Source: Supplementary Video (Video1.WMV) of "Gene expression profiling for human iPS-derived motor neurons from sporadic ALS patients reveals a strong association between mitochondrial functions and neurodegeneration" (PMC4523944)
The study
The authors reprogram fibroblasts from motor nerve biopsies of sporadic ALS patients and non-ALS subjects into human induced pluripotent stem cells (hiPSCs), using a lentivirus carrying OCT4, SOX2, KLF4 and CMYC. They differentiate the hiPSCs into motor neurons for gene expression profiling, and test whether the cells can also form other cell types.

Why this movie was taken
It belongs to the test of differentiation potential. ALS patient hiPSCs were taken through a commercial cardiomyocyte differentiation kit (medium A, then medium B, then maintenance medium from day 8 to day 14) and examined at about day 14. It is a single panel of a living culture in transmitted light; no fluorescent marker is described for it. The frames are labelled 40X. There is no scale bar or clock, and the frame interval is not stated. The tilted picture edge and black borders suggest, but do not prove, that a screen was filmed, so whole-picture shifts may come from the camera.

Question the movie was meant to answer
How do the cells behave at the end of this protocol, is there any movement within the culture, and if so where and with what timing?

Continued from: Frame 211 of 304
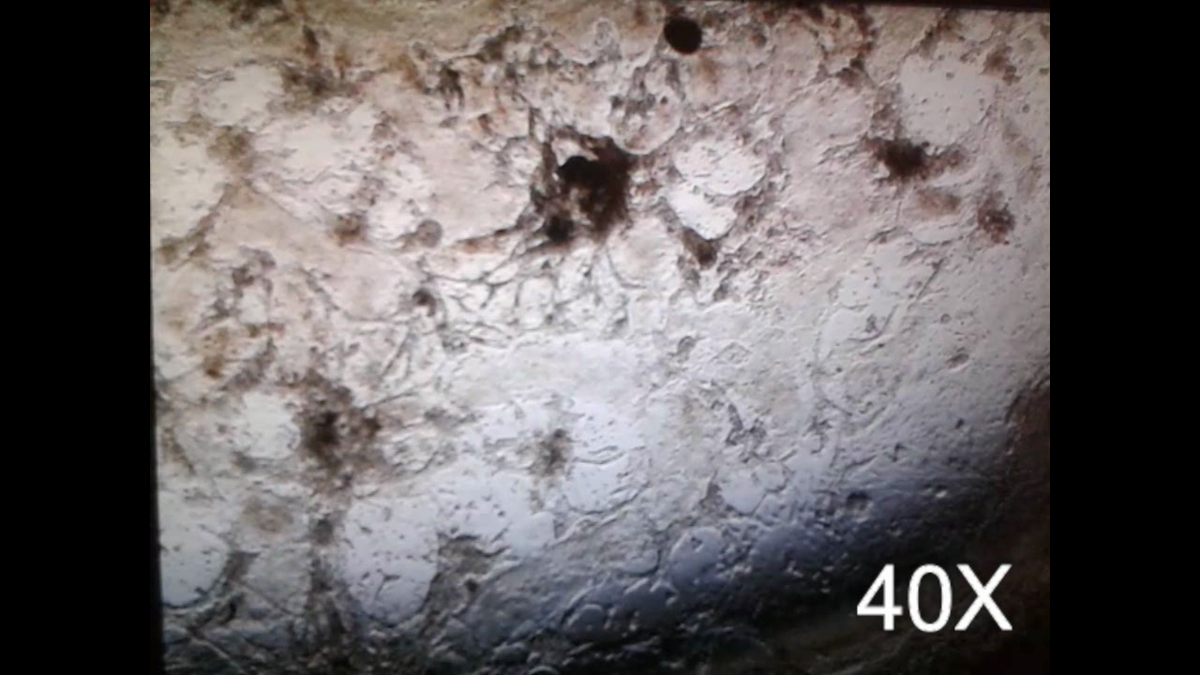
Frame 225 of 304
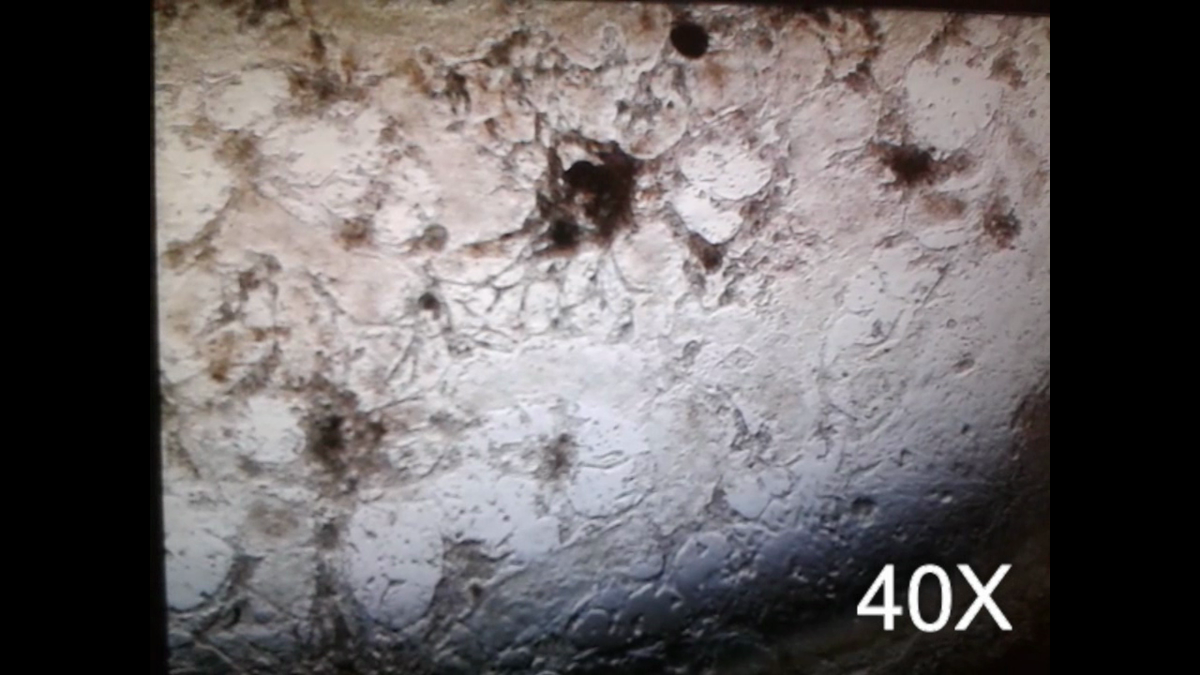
The three clumps hold their contraction while the far node beats a second time. The largest clump stays filled with its strands drawn in, and the remote dark clump and the large clump in the lower network stay shortened throughout. The node was relaxed at the start, compacts at about frame 216 and begins to loosen by the end; the rounded body beside it darkens with it.

This is the third time the node has given two short pulses, each lasting only about 8 to 12 frames, within one long contraction of the lower clump. The larger clumps do not release between the pulses, so the node's cells must recover and shorten on their own. They may have briefer action potentials or faster calcium removal, allowing them to fire again while neighbouring tissue is still active. A second impulse from that tissue, or an extra depolarization within the node, could trigger the repeat; voltage or calcium imaging would be needed to tell.

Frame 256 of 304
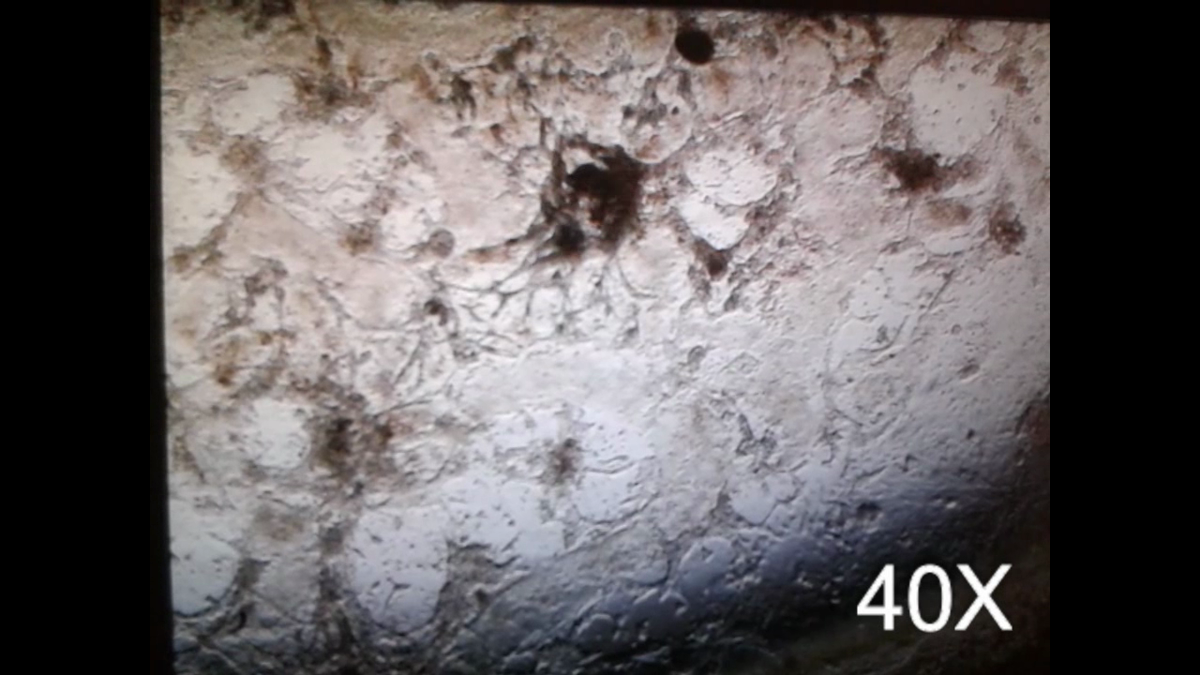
The third beat ends, and the largest clump starts another. The far node and the rounded body beside it relax within the first few frames. The largest clump releases between about frames 229 and 238, opening its pale interior, and the large clump in the lower network follows at about 237 to 245. The remote dark clump holds longest and relaxes only at about frames 250 to 255. Then, at frame 256, the largest clump shortens again and has covered about half its usual inward movement, while the lower clump and the node are still relaxed.

The largest clump's new beat comes about 64 frames after its last, sooner than the 74 before it, so its pacemaking is regular only in a loose sense. Its contraction also lasted about 40 frames this time, compared with about 30 in the earlier two, leaving a shorter rest of some 20 frames.

The largest clump fires almost as soon as the remote one has relaxed, which may be coincidence. Leaky membrane currents or calcium released between beats could bring the largest clump to threshold again; nothing here reports voltage or calcium.

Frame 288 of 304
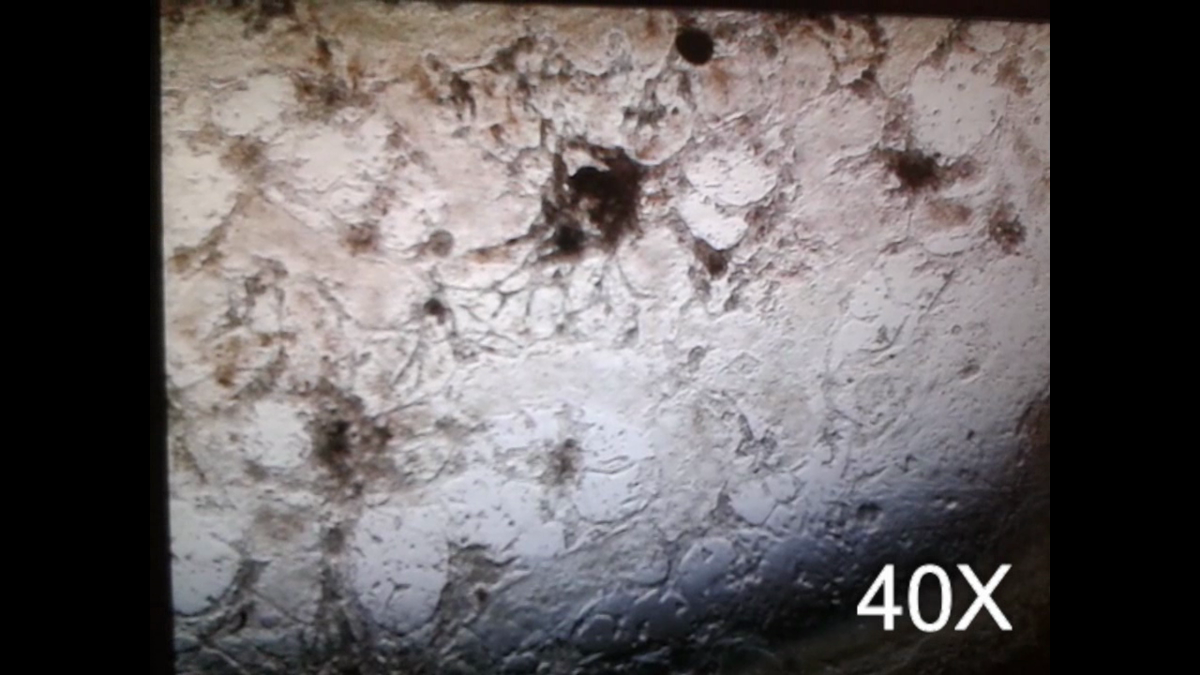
The fourth beat spreads out over the culture. The largest clump completes its shortening by about frame 261, and the remote dark clump shortens alongside it from about 258. The large clump in the lower network stays relaxed until about frame 273, then shortens within four or five frames, drawing surrounding tissue inward and darkening its core. The far node compacts in the same step as the lower clump, partly loosens by about 282 and is compacting again by the end. The rounded body beside it darkens, brightens and darkens with it.

The grouping is now clear. The remote clump has begun within a few frames of the largest in every beat, and the node's first pulse has come with or just after the lower clump. Between these two groups the delay has been about 16, one or two, five and now 17 frames. The lower clump's own intervals are steadier, about 78 and now 76 frames, than the largest clump's 74 and 64.

This is most simply two pacemaking patches running at slightly different rates, with little excitation passing between them. Delayed conduction through poorly coupled cells remains possible.

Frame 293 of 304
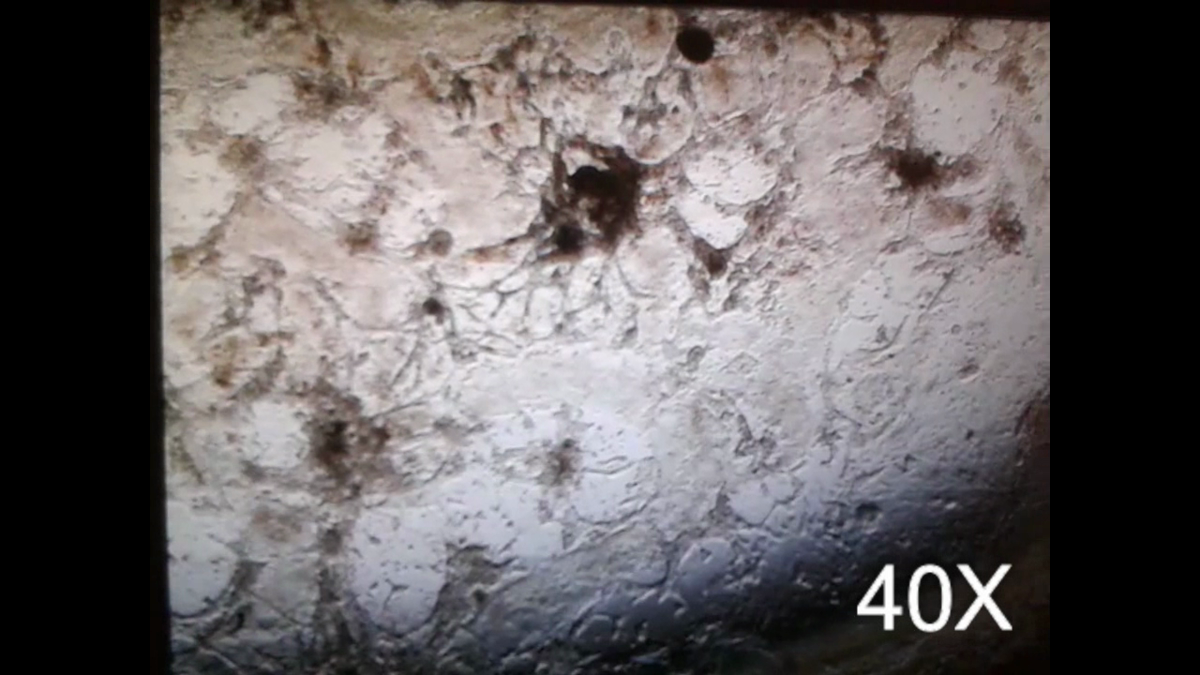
All three clumps stay contracted. The largest clump remains filled with its strands drawn in, the remote dark clump stays shortened, and the large clump in the lower network keeps its darkened core. The far node is at the height of its second pulse and begins to ease by the end; the rounded body near it is also dark. Camera movement shifts connected and unconnected structures together and adds nothing to the biology.

By now the largest clump has held its contraction for some 35 frames, so this lack of motion is sustained force and not rest. If these are cardiomyocytes, calcium has stayed raised enough to keep myosin on actin. The stretched outer strands toward the node continue to balance the pull, which is why the distance from the largest clump to the node changes so little.

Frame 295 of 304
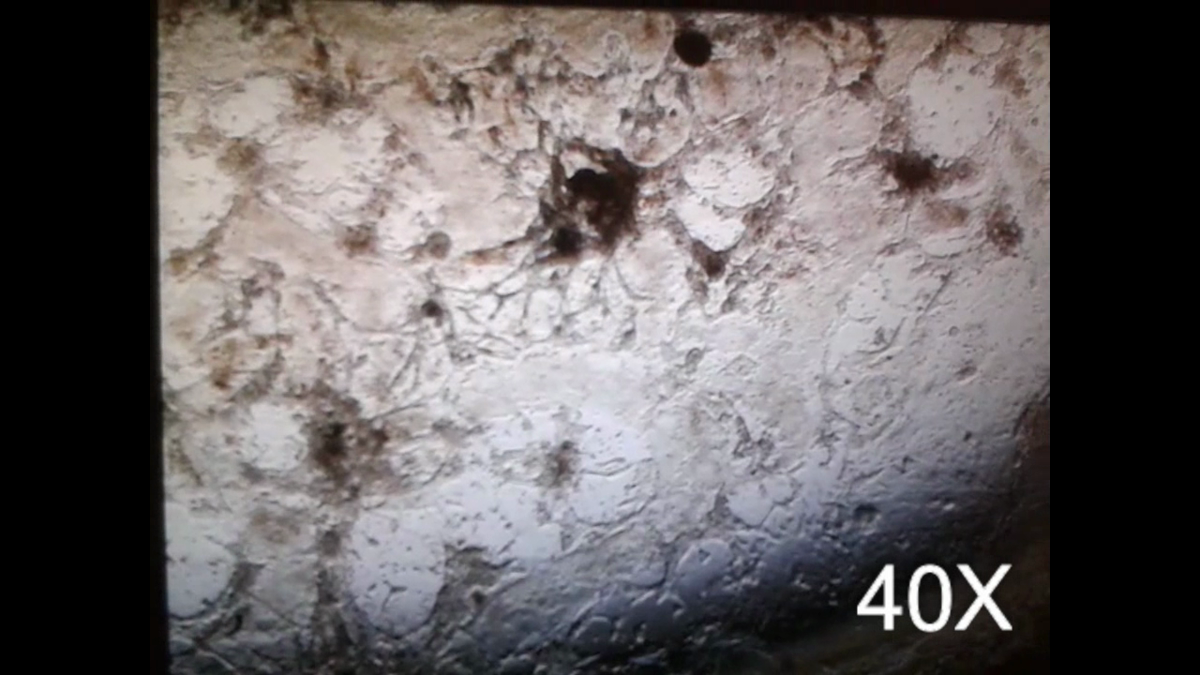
The three clumps are still contracted. The largest remains filled inside with its strands drawn toward it, the remote dark clump is still short, and the large clump in the lower network has not released. The small shift common to the whole picture is camera movement.

Only the far node seems to change: it loosens slightly, and the rounded body beside it brightens in one step. This is how their earlier pulses began to end, so the node's second pulse is probably subsiding while the larger clumps stay active.

The largest clump has now held for about 39 frames, close to the 40 of its previous contraction, so it is probably near release. That release is not seen.

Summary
In other hiPSC-derived cardiomyocytes, spontaneous action potentials let calcium in and release more from the sarcoplasmic reticulum; myosin then shortens the sarcomeres, and gap junctions spread the excitation. This day-14 culture is a mixed tissue of dense clumps and branching strands over a thinner sheet, and several of its clumps contract repeatedly. Once whole-picture movement is removed, the largest clump shortens at about frames 16, 118, 192 and 256 and relaxes around frames 47, 150 and 234; the last contraction is still held at frame 295. The large clump in the lower network shortens at about frames 32, 119, 197 and 273 and relaxes around 77, 165 and 241. A remote dark clump begins each beat within a few frames of the largest. The network's far node compacts with or just after the lower clump and gives two brief pulses per beat. During each beat clumps darken, narrow by about 3%, and draw strands and nearby tissue inward, while the central thin sheet stays still. The jump at frame 100 is a camera shift or a join in the recording.

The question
The culture beats without any stimulus described, in discrete patches. Shortening takes about one to five frames, the clumps hold it for about 30 to 45, and release takes roughly 8 to 12. The largest clump's intervals are about 74 and 64 frames, and the lower clump's about 78 and 76; the longer first intervals, 102 and 87 frames, span the possible join. The lag between the two clumps varies: about 16, one or two, five and 17 frames. The real frame interval is not stated. About every sixth frame repeats the one before, as when a 25 frame-per-second recording is saved at 30; at 30 frames per second the intervals would be about 2.1 to 2.6 s, or 23 to 28 beats per minute, within the 12 to 66 measured in single hiPSC-derived cardiomyocytes (PMC3984432). Rapid, reversible, repeated contraction strongly supports functional cardiomyocytes after this protocol, but without a marker it does not identify them, and one patient culture shows nothing specific to ALS.

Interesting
First, the largest and lower clumps do not keep a fixed delay, so they are probably separate pacemaking patches with weak coupling at most; confidence is moderate with only four beats. Joined clusters of human stem-cell-derived cardiomyocytes synchronise elsewhere (PMC8178324). A longer recording with calcium imaging, connexin 43 staining and a cut between the clumps would test coupling.

Second, the clumps hold their contraction for 30 frames or more, about 1 s or longer at 30 frames per second, whereas single hiPSC-derived cardiomyocytes held theirs for at most about 30 ms (PMC3984432). Long action potentials, slow calcium removal, cells firing out of step within a clump, or slowed playback could explain it; confidence in any one is low. Voltage and calcium imaging with a known clock would separate them.

Third, the far node pulses twice for about 8 to 12 frames while the lower clump contracts once, and a nearby rounded body darkens with most of these pulses. Faster-recovering cells answering a second impulse, or an extra depolarization of their own, are possible; confidence in the double pulse is high and in its cause low. Recording the node and lower clump together, then pacing the clump, would show which leads.

